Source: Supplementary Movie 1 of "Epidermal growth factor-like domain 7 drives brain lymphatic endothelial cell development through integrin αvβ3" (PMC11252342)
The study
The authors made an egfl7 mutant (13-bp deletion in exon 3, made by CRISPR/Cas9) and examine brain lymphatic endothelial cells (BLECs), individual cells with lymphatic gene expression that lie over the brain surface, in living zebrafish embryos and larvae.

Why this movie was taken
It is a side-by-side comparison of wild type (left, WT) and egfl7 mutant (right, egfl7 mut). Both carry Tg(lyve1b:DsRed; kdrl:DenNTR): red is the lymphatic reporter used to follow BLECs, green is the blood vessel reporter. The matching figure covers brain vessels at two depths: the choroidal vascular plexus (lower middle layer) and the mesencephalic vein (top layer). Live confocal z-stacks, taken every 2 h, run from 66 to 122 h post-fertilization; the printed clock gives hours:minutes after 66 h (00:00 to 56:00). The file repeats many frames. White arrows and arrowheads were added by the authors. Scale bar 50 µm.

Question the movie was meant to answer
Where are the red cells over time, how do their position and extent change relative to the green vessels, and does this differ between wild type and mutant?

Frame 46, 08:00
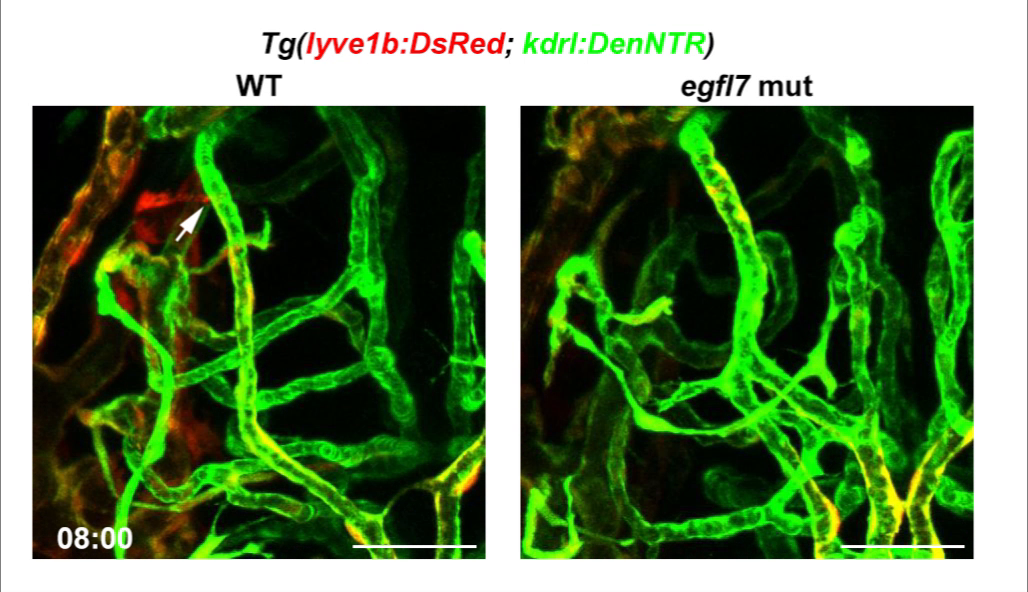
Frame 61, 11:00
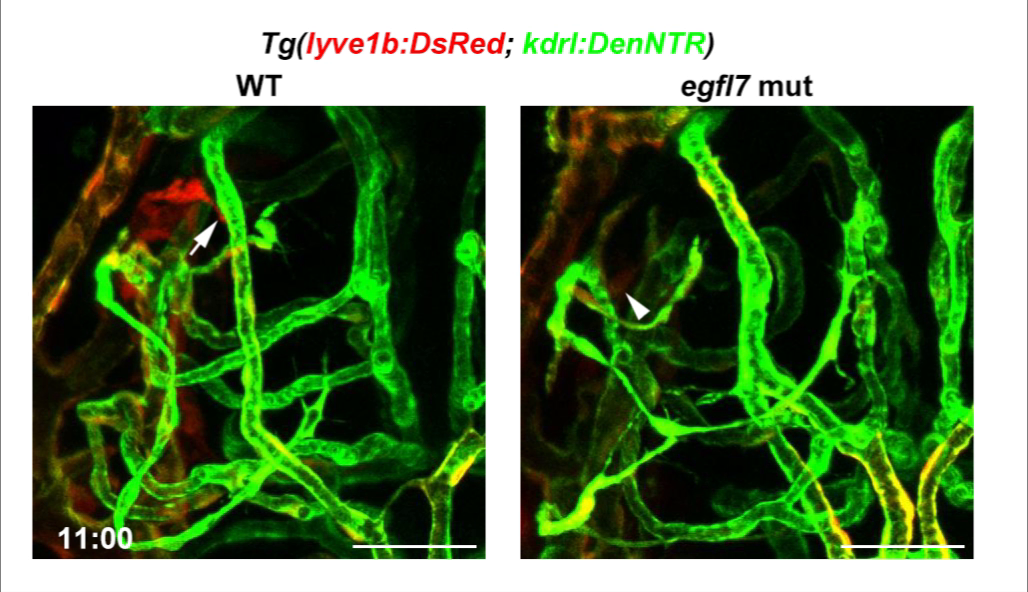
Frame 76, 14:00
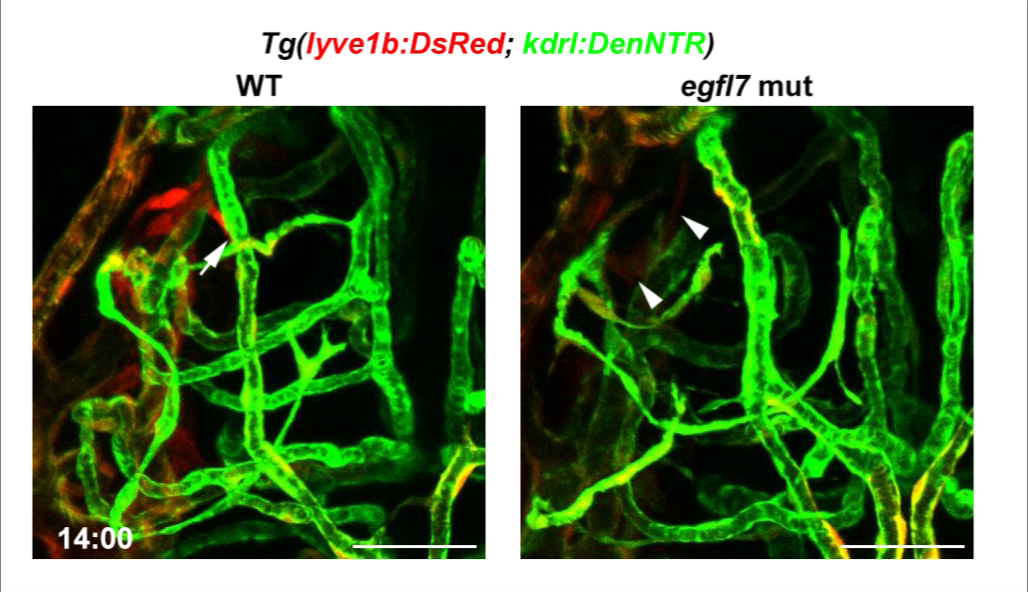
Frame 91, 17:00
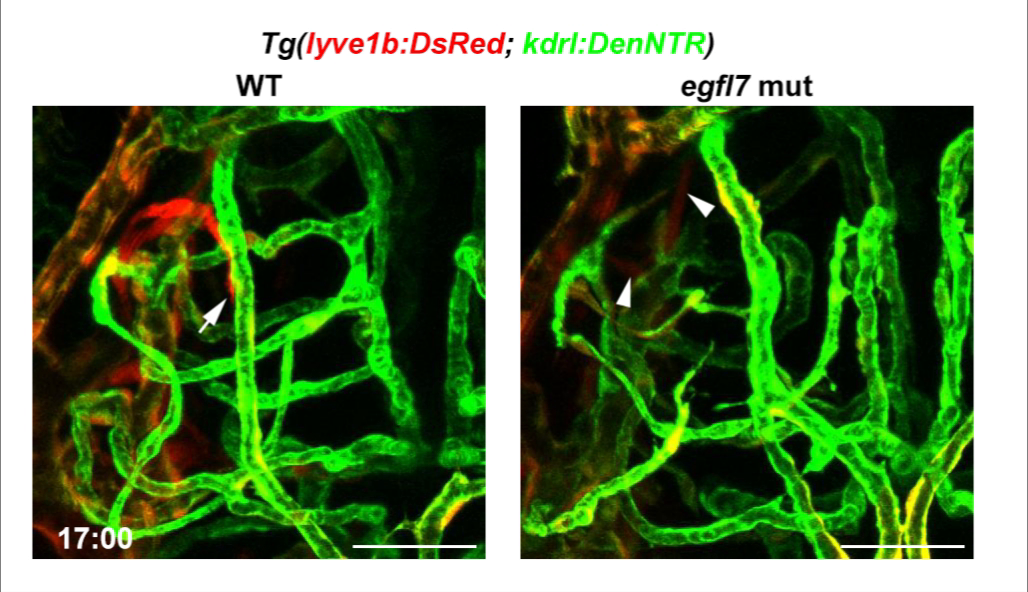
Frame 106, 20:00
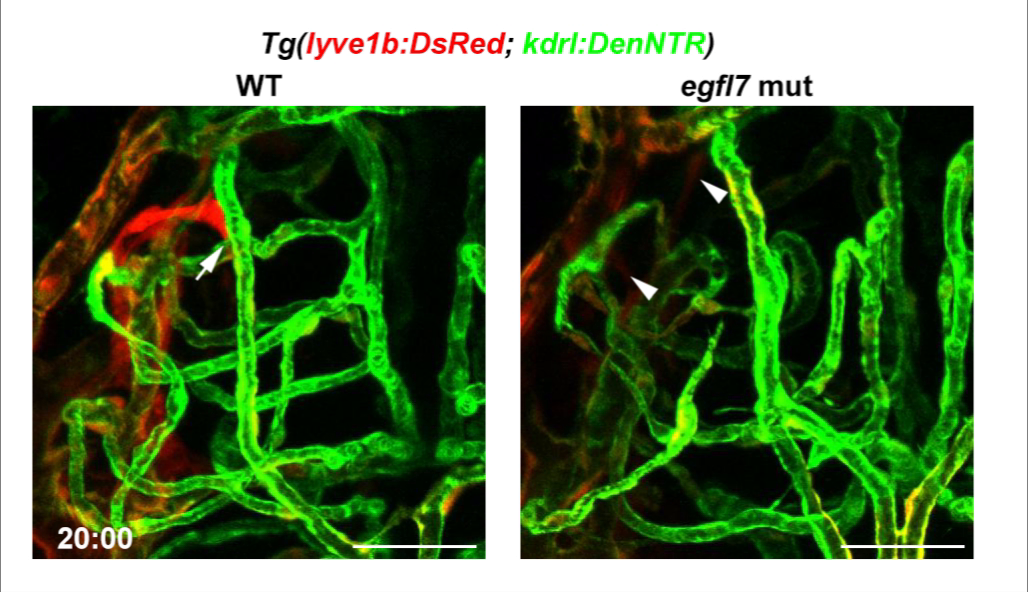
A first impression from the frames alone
Both mutant lyve1b patches may match wild-type cells that also stay put, so the mutant may lack only the vein-migrating population. Seen: the lower mutant patch lies at a hook-shaped, strongly kdrl-positive lateral vessel. Wild type has a similar hook with a bright lyve1b body beside it, which fills in from about 32:00 and stays there through 56:00. The upper mutant patch resembles the wild-type patch beside the upper vein, which appears at 26:00 and does not travel. What has no mutant counterpart is the arch, the vein band and the lower band. Inference: instead of all BLECs being sluggish, stationary BLECs may form in the mutant while a migratory subset is never made, dies, or fails to leave. This weakens the earlier view in the notes that the lower patch is direct evidence of failed spread. Homology is judged from vessel layout only, in one fish per genotype.

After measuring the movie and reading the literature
A missing travelling-cell subset is not shown
In one zebrafish egfl7 mutant two leftover clumps of brain-lymphatic cells sit near two sites that also hold such cells in one normal fish, but the movie cannot show whether a separate travelling cell type is missing or one small pool of cells simply failed to advance.

The deciding test, following single cells from 66 h in several fish, cannot be run on this movie: one fish per genotype, 2-3 h sampling, projections, no nuclei. The choice between a missing subset and a stalled pool therefore stays open.

What is seen: the mutant holds a static red patch inside the hooked vessel and another beside the top of the central vein. Wild type also has red at both sites. The mutant lacks arch, vein band and lower band; its vein strip stays at 0-4 grey levels, against 26-49 in wild type from 23 h. The first reader's layout is right.

The timing is not. The wild-type hook is not new at 32 h: its box rises from 19 at 8 h to 73 at 26 h, though it goes on to 114 at 43 h. From 26 h hook and arch are one object at 8 of 8 time points at threshold 60, 7 of 8 at 80, but only 2 of 8 at 110. The plexus limb also joins the hook at 32-48 grey levels through most of 20-43 h. Hook cells may thus come from arch, plexus or both, and this leaves room for the reader's view.

The wild-type upper patch follows a thin red process from the arch at 14-23 h, and the mutant upper patch follows a faint streak whose rear end shortens by about 16 µm from 17 to 26 h, with at most 5 px of drift. Both links are weak: 12-36 in wild type, 8-20 in the mutant; wild-type arch and upper patch never join at threshold 60 after 14 h (0 of 12). I cannot say that either upper cell arrived by that path.

My best guess (about 60%) is the ordinary one: a late, small pool that fails on the vein and hardly expands. The paper says most sprouting cells stopped near the plexus, with identity kept, fewer progenitors, less proliferation and no extra death at 6 dpf. Loops return with egfl7 or lowered ILK, and a minority of mutants form loops anyway. A lost subset is about 15%; none of these data excludes it.

Earlier work shows division after sprouting, cells that become sessile on arrival and two wild-type routes. What is new is small: the second patch and its wild-type counterpart, with Fig. 5c moving one arrow between two structures. Front-rim cells in other mutants are compatible but are stills. The copied mutant panel at 02:00 and unknown gain add caution.

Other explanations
1. First reader's view, stationary cells form and a migrating subset is never made, dies or cannot leave: about 15%. For: mutant lower patch is static; vein strip 0-4; WT hook may be fed from the plexus rather than the arch. Against: no marker or trace defines two classes; the mutant upper patch may have arrived along the streak; some mutants make loops.
2. Route-specific failure, vein route lost and front route kept: about 15%. For: a red process points to the upper site in both fish before a body forms there. Against: links are weak (WT 12-36, mutant 8-20).
3. The upper mutant patch is local brightening of neighbouring lyve1b+ tissue and the streak is a different out-of-plane structure (may hold together with any of the above): about 30%. For: strong red tissue adjoins it from 11 h; weak streak link. Against: compact body with a tail at 23-26 h.
4. Gain or depth alone explains the empty mutant vein strip: under 5%. Against: patches reach 80-92 in the same panel; the authors' counts in other fish agree.

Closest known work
Nearest: PMC11252342 (source, opened): already reports sprouting cells stopping at the plexus and failing on the vein. Left as new: only the site-by-site comparison with WT and the presence of a second, upper patch.
PMC5457137 (passages opened): WT sprout divides after sprouting; leader and follower cells lose contact while moving along the vein. Similar to the WT panel; its ccbe1 mutants are reported to lack the cells, unlike the residual patches here.
PMC5423774 (passages opened): cells leave the optic choroidal plexus, migrate, then become sessile on the tectum, so 'stationary' need not be a cell class. No egfl7.
PMC11220022 (passages opened): WT cells migrate along the vein or along the ventral midbrain. Same: more than one route. Differs: no mutant that keeps one route.
PMC13565364 (review, passages opened): treats lineage and functional heterogeneity as unresolved; no stationary/migratory classes in the passages returned.

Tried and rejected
Withdrawn after checking: (1) that the mutant lower patch appears before the WT hook has red signal; WT already reads 98-108 there at 8 h. (2) That the WT hook body is shown to come from the arch; the plexus limb also connects. (3) That the mutant upper cell 'probably arrived'; the streak link is only 8-20 grey levels.
Automatic streak-upper labels after 29 h in a check and the rise to 36-84 at some late times in a check reflect the upper body growing into the streak box and are not used. Streak rows below y about 125 at 17 h carry comparable green (49-59) and were excluded. WT upper centroids before 17 h include the arch edge. Arch-hook seeds are fixed boxes, so 0 at 11 h may be a seed miss. No nuclei, so no cell count.

